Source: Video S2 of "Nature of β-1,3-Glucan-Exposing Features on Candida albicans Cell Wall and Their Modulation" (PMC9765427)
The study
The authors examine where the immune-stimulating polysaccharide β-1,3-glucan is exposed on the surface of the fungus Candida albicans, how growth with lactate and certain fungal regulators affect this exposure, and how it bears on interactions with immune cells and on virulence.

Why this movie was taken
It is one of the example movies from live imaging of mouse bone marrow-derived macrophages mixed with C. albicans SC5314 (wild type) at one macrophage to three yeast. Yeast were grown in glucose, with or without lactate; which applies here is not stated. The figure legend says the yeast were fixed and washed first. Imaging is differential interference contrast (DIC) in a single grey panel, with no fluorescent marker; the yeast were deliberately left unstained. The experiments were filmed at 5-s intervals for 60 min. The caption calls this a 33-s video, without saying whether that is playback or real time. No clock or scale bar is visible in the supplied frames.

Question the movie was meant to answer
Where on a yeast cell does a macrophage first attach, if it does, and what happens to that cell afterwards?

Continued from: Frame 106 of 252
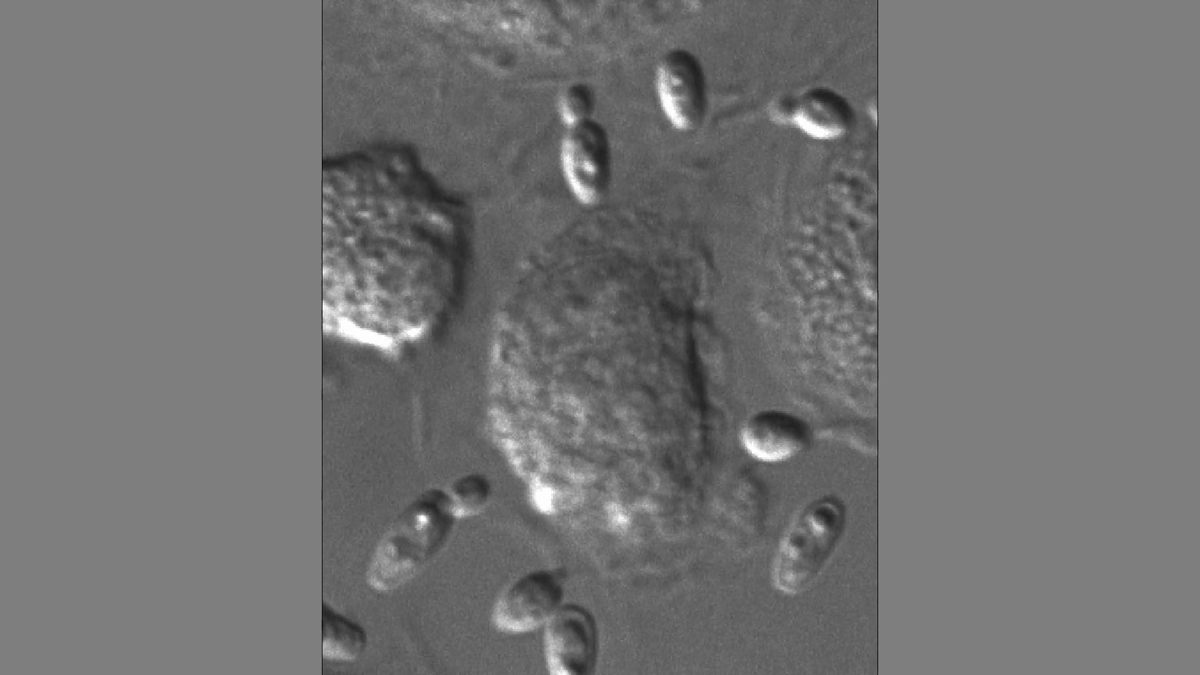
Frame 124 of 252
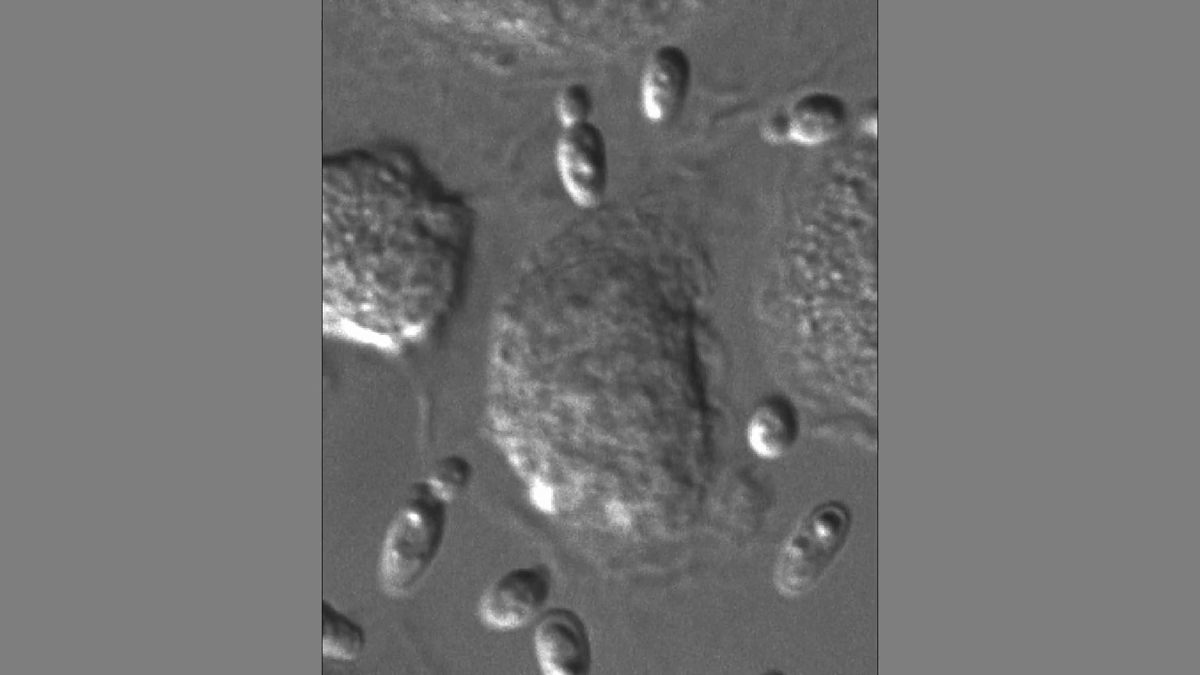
The left-hand macrophage now offers the most interesting possible contact. The fine process from its lower edge becomes clearer, and the budded yeast that the central macrophage failed to hold swings its bud toward it, mostly late in the interval. The bud-neck end now lies at or beside the process tip while the mother's body stays nearly in place. The process is probably a filopodium or retraction fibre, and receptors on it could reach glucan exposed near the neck. Capture is unproven: this swing may be the same drift that turns the distant budless yeast.

The lone yeast right of the central macrophage tips end-on, then stands steeply upright, its outer end swinging off the strand beside it, which argues against a tether there. At the central macrophage's upper margin, the mother pole stays close with no cup forming, and the small-budded yeast below slides slightly away. The central macrophage's crease and cross-fold persist, so no uptake is visible.

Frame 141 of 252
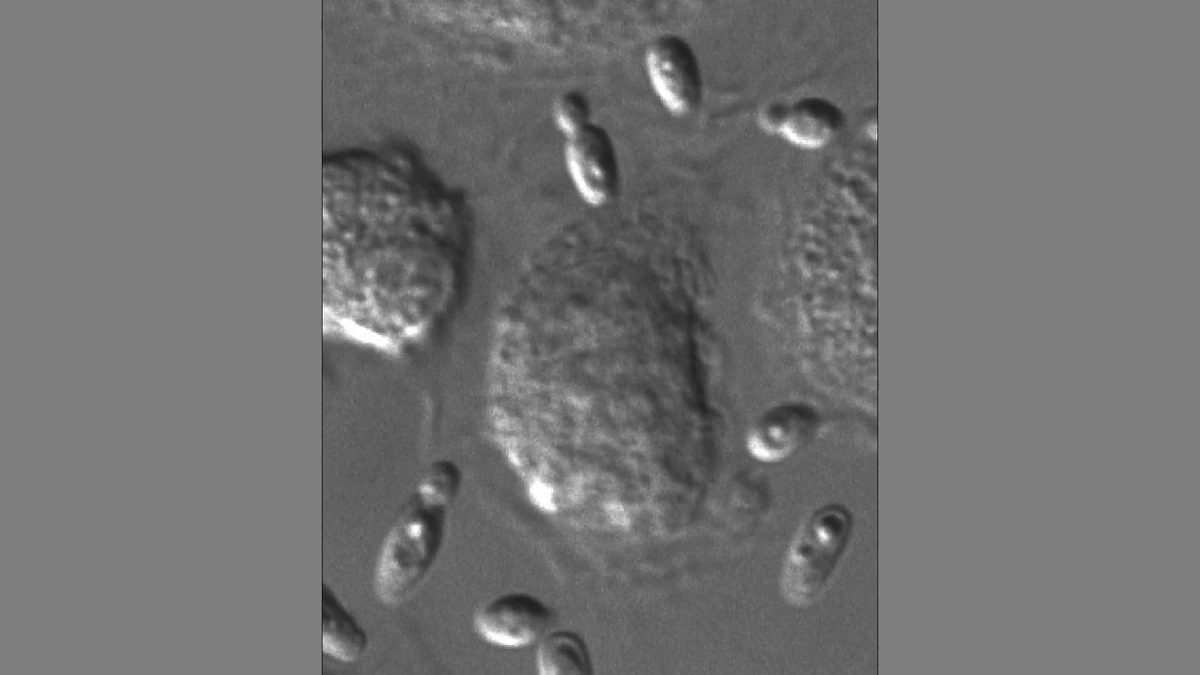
The macrophages still engulf nothing, but the left-hand cell's fine process stays with its candidate yeast. The process bows slightly toward the pair while the bud swings back toward it, so its tip still meets the bud or neck region. That persistence modestly favours adhesion through receptors on the process, perhaps to neck glucan, but the mother barely moves and nothing hauls the pair inward.

The lone yeast right of the central macrophage gradually tips back to oval, bringing its outer end beside the right-hand macrophage's strand again. Repeated approach and release looks more like rocking than firm capture. The budless yeast near the top also swings one end close to a strand. The small-budded yeast below flattens and slides away along with its neighbour, so that possible neck contact is lost.

At the central macrophage's upper margin, the mother's pole slides sideways without a cup forming, so it is not yet held. The main crease holds and the lower-right flap becomes more compact, probably through local actin remodelling. A smooth disc with a darker centre comes into view in the left-hand macrophage. It is most likely the nucleus with its nucleolus, perhaps revealed as the cell changes thickness, although a vacuole cannot be excluded; no yeast was seen entering there.

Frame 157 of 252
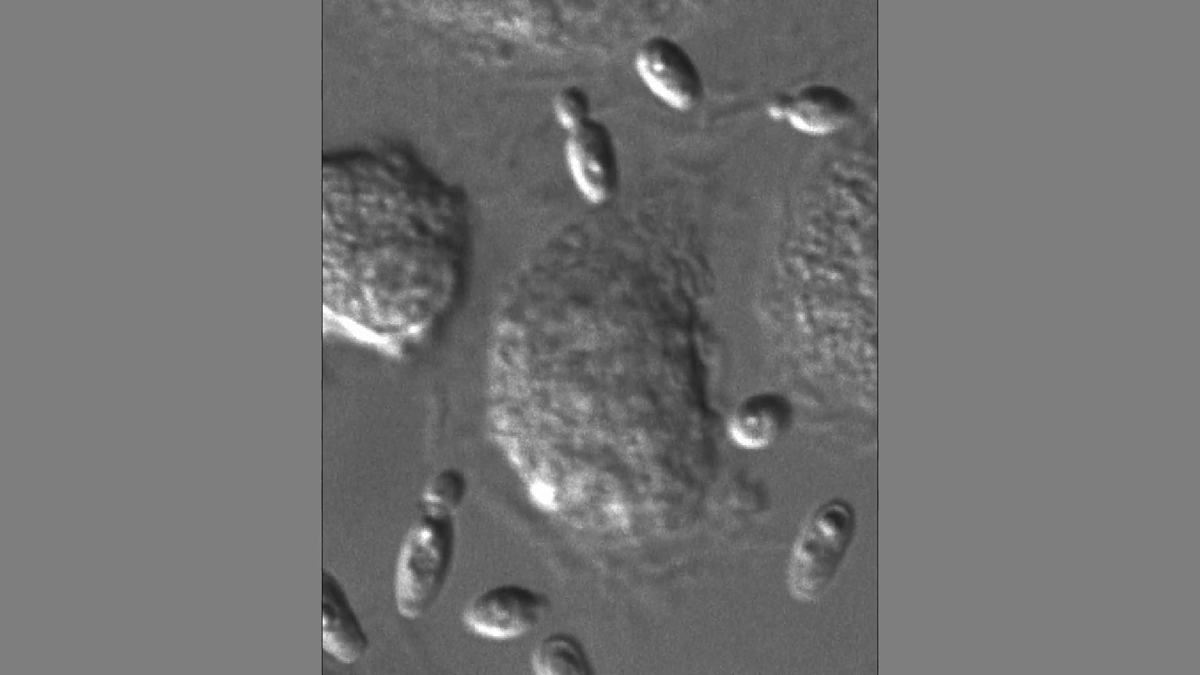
The central macrophage may now be holding a yeast at its upper margin. The mother's far pole, which had been sliding along the edge, settles and barely moves, while the bud at the other end keeps swinging. The pair had turned about its middle before; now it turns about the pole. That change favours weak adhesion there, though catching on the dish could look similar, and no cup forms.

On the right, the lone yeast slides toward the margin while tipping almost end-on, until one side lies at or just beside the edge near a small point in the cortex. The approach is gradual and leaves the right-hand macrophage's strand behind, further weakening the idea of a tether there. Without a budded end to identify, this contact cannot be assigned to a scar or neck.

The left-hand macrophage's candidate swings its mother upright more than its bud moves, as a flexible bud tether would allow, but the bud drifts slightly outward and its link to the process is less clear. The budless yeast near the top also turns, by larger amounts at both ends, as an unattached cell would. The smooth disc in the left-hand macrophage stays in view, as a nucleus should.

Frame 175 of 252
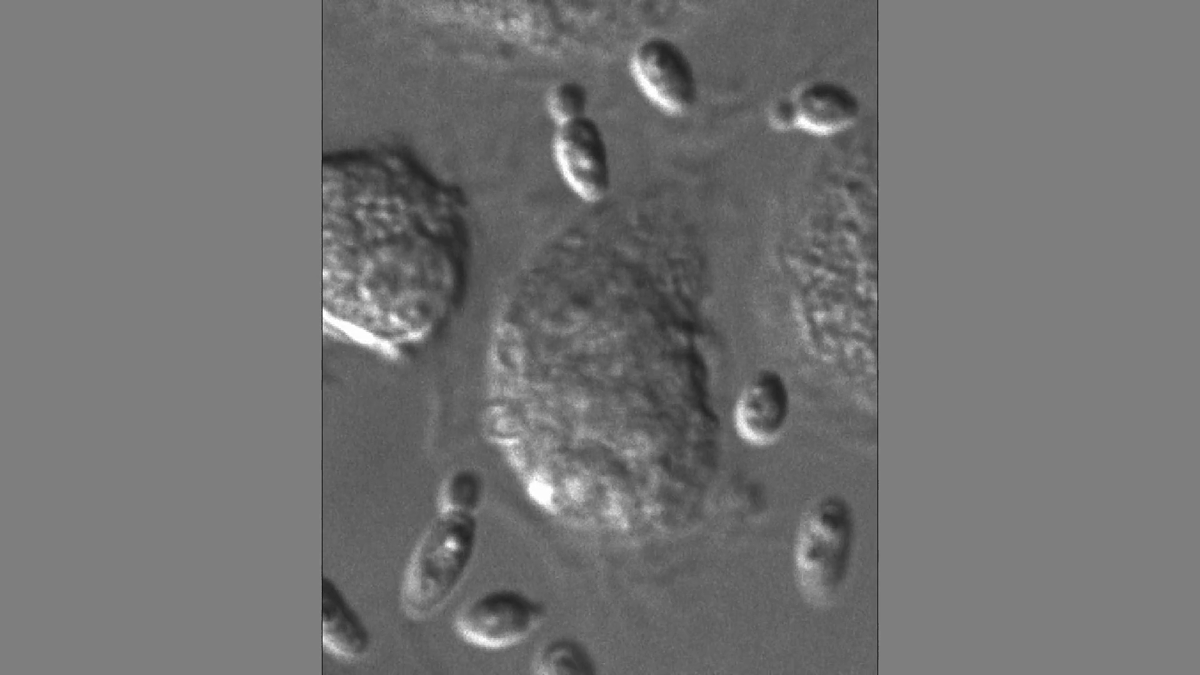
The central macrophage loses its newest contact but keeps its oldest. The lone yeast on its right tips back from end-on to an upright oval, mostly in the second half of the interval, and a clear gap opens at the cortex. That touch was transient, or only proximity.

At the upper margin, the mother's far pole stays within about a twentieth of the pair's length while the bud ranges about twice as far, and the macrophage's edge now peaks as a small dark point at that pole. The two together strengthen the case for adhesion there, away from the visible bud neck, but no cup climbs the yeast.

The left-hand pair slides back toward the central macrophage, carrying its bud off the fine process, so a lasting tether there now looks unlikely. A faint line now joins the end of that process to the central macrophage's left edge, so it may bridge the two macrophages rather than probe freely.

Small ring-like contours emerge along the central macrophage's left edge, probably vacuoles, macropinosomes or surface blebs, though a focus shift could reveal them. None contains a yeast. The disc in the left-hand macrophage remains visible, consistent with a nucleus.

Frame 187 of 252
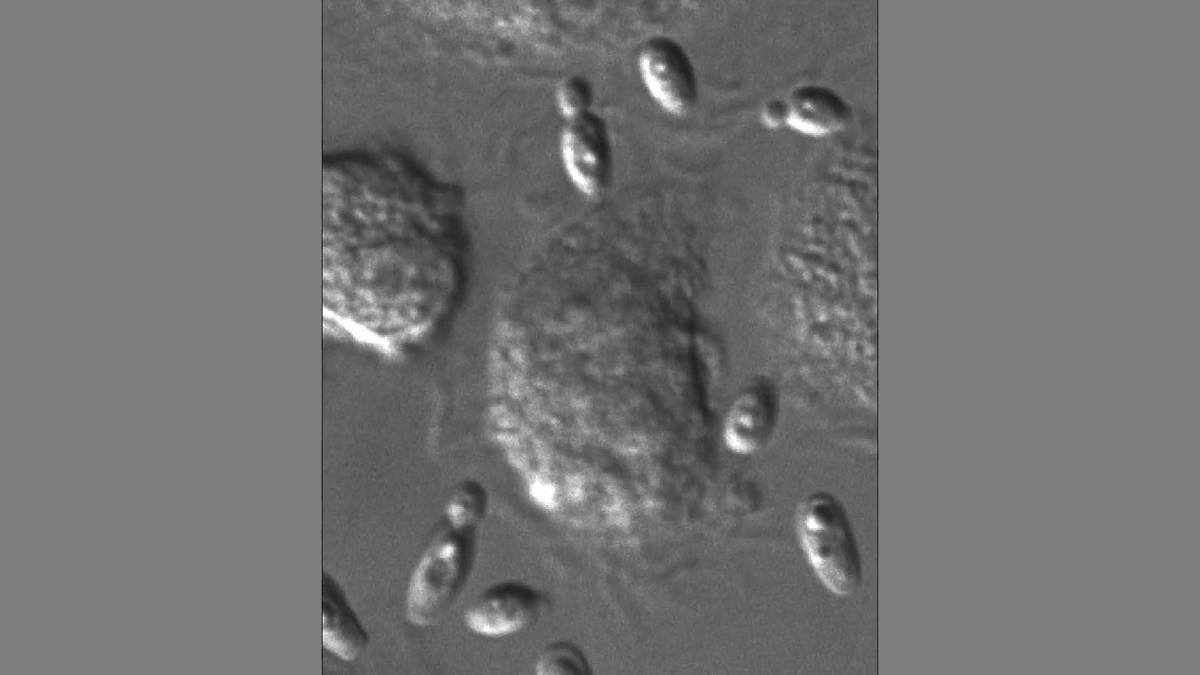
The central macrophage keeps its hold on the upper pair and regains a close approach on the right. At the upper margin, the mother's far pole moves by no more than a few hundredths of the pair's length while the bud at the other end swings two to three times as far, and the membrane point remains at or within a sliver of the pole. Adhesion there is now the best-supported contact, although the membrane does not advance over the yeast.

On the right, the lone yeast leans over and slides back toward the margin early in the interval, then holds with its lower end at or just beside the cortex. A thin fold just above it becomes clearer over the same frames. The fold was already present while the yeast stood away from the cortex, and ruffles formed along this margin with no yeast present, so it is more likely ordinary ruffling than a response to this cell; it does not wrap it. Without a bud, the contact end cannot be called a scar or an unspecialised wall.

The left-hand pair slides farther from the fine process, again arguing against a tether. The ring-like contours on the central macrophage's left edge fade, consistent with transient blebs or macropinosomes or with a focus change. No yeast is engulfed.

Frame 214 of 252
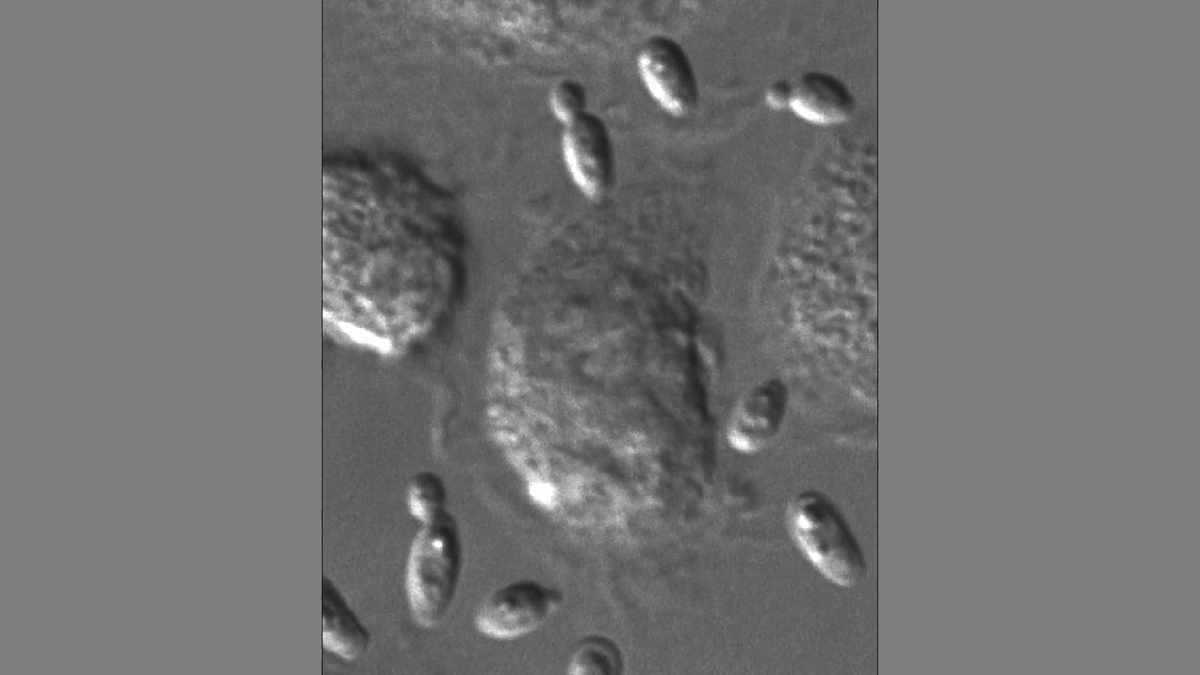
The macrophages still engulf nothing, but the upper pair gives the clearest sign yet of a held yeast. Its bud swings back and forth across about a fifth of the pair's length while the mother's far pole stays within a small fraction of that beside the macrophage's upper margin. Free yeast elsewhere turn about their middles and move at both ends, so a flexible attachment at the pole fits better than rocking, although local friction cannot be ruled out. In other work C. albicans yeast bud in a bipolar pattern (PMC4881018) and dectin-1 staining gathers around bud and birth scars as well as at small foci (PMC7343991), so this pole could carry a scar; none is resolved here. No cup forms.

The lower-left pair is not held by either neighbour. Its bud swings away from the central macrophage and passes just beyond the tip of the left-hand cell's fine process, while the mother's body barely shifts. The process neither bends after the bud nor stops it.

The lone yeast on the right leans in until its lower end meets or nearly meets the cortex, then eases slightly outward. The fold above it persists without spreading around the yeast, which makes ordinary ruffling likelier than an early phagocytic response.

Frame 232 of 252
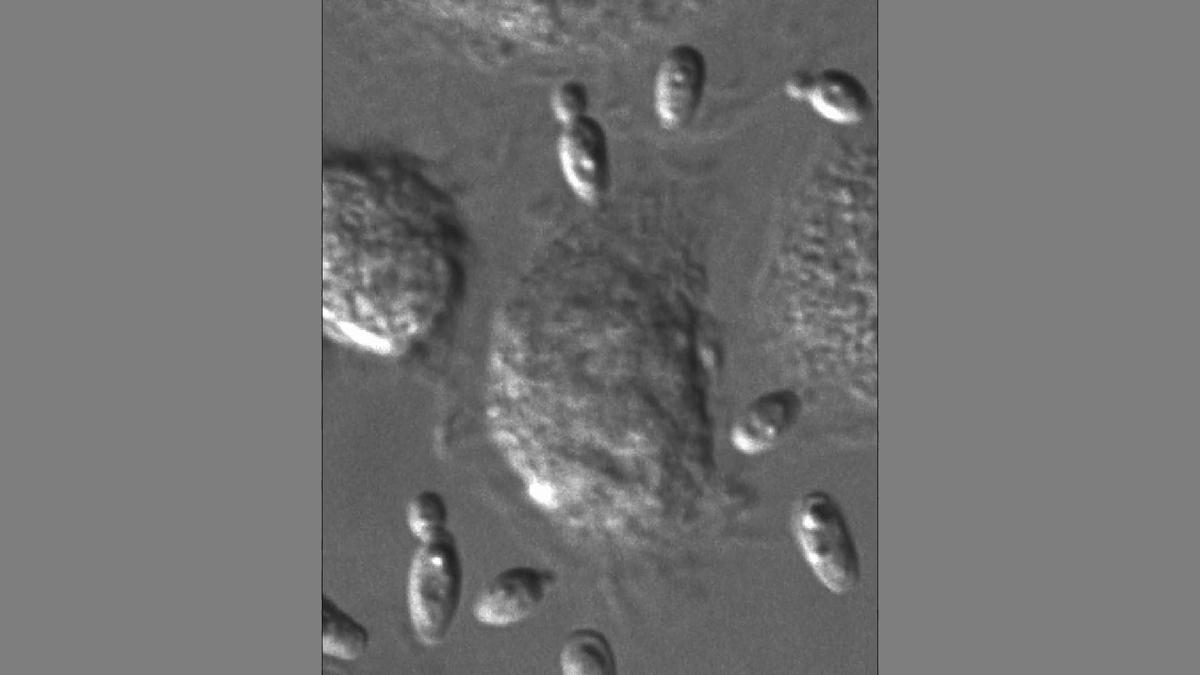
The macrophages still ingest nothing, and the upper pair remains the only yeast that looks held. At the central cell's upper margin, the bud ranges over about twice the distance of the mother's far pole, which stays beside the membrane point. The two ends finish about equally displaced, but the path between shows the pole as the quieter end, so the earlier case for attachment there stands.

On the right, the lone yeast gradually flattens by swinging its outer end while its inner end hardly moves. A flexible attachment would allow that pivot, but a narrow gap seems to separate the inner end from the cortex. The cortical fold above it condenses into a small rounded lobe instead of reaching for it, which again suggests ordinary actin-driven ruffling. The free budless yeast near the top turns steadily, both ends moving.

The lower-left pair slides farther from both macrophages and leaves the fine process behind as that process kinks. Its small-budded neighbour shifts the opposite way, so uniform flow cannot explain both; local jostling of unattached, fixed cells probably can.

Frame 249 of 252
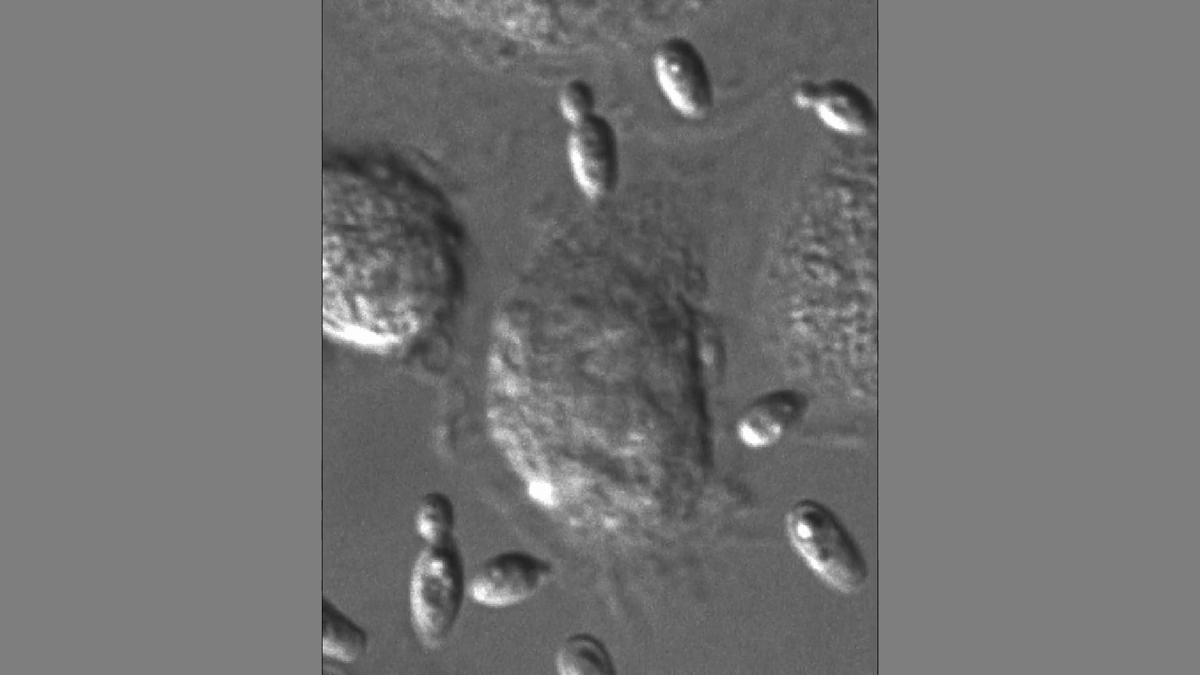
The macrophages reach almost the end of the movie without engulfing a yeast, but one still appears attached at its pole. At the central cell's upper margin, the bud swings over about a seventh of the pair's length while the mother's far pole stays within about a third of that distance, beside the membrane. The free budless yeast near the top moves more at both ends, as an unattached fixed cell would. The lone yeast on the right steepens, then flattens again while easing away from the cortex, so the earlier pivot does not mark a lasting anchor.

The macrophages' membranes stay active: the central cell's right-hand lobe lengthens into a fold, and small rounded lobes appear at the left-hand cell's lower edge, probably ruffles or blebs. Neither encloses a yeast. If the pole is bound, the contact has not spread into a cup. Mannan masking, a patch of exposed glucan too small to recruit many receptors, or too little firm contact could explain that, but unlabelled DIC cannot separate these, nor show what the pole presents.

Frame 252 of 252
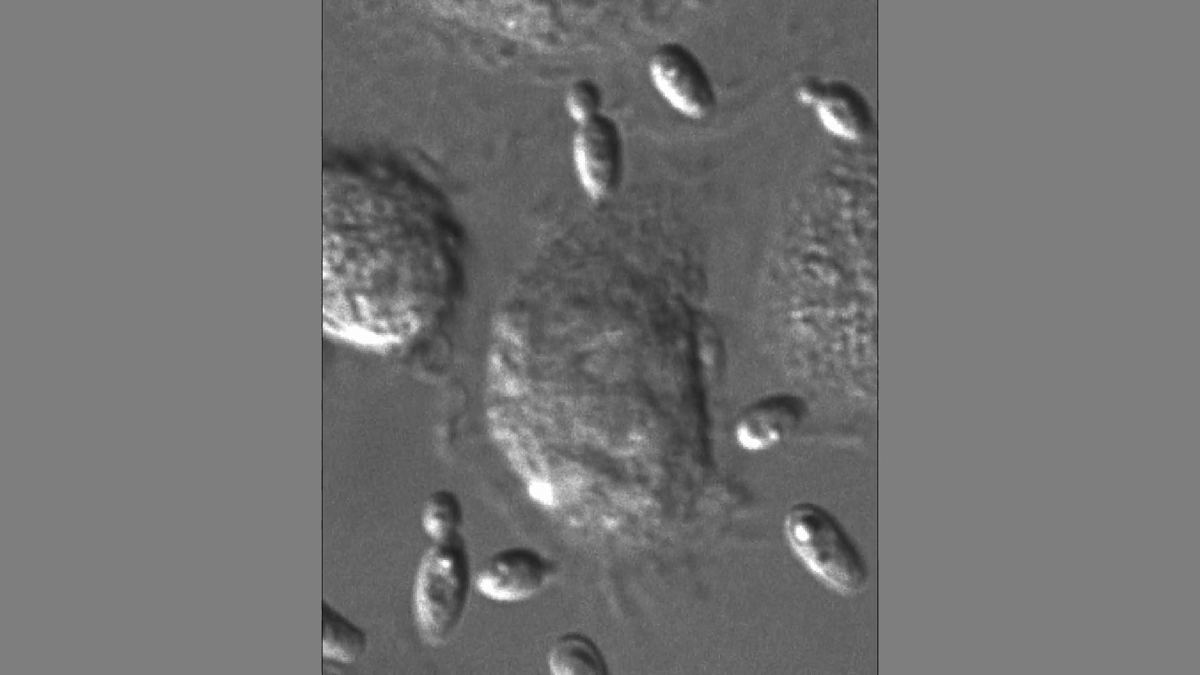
The movie ends with the upper yeast still resting its pole against the central macrophage and no yeast ingested. In this last short interval, the pair's bud swings sideways about three times as far as the mother's pole, continuing the pivot at the macrophage's margin. The pair at the lower left slides slightly with bud and mother together, a free yeast at the lower edge of the field shifts the opposite way, and the budless yeast near the top turns a little, so the upper pair does not simply move like its unattached neighbours. The interval is too brief to prove attachment alone. The lone yeast on the right flattens slightly but stays separated from the cortex.

The macrophages' folds and lobes barely change, and no cup forms. Their earlier remodelling suggests the actin machinery works, so uptake probably stalls between a small polar contact and the spread of receptor engagement that builds a cup, although receptor signalling is not visible here. The yeast show no germ tubes or obvious bud growth now, as expected if fixed, though so brief an interval is weak evidence.

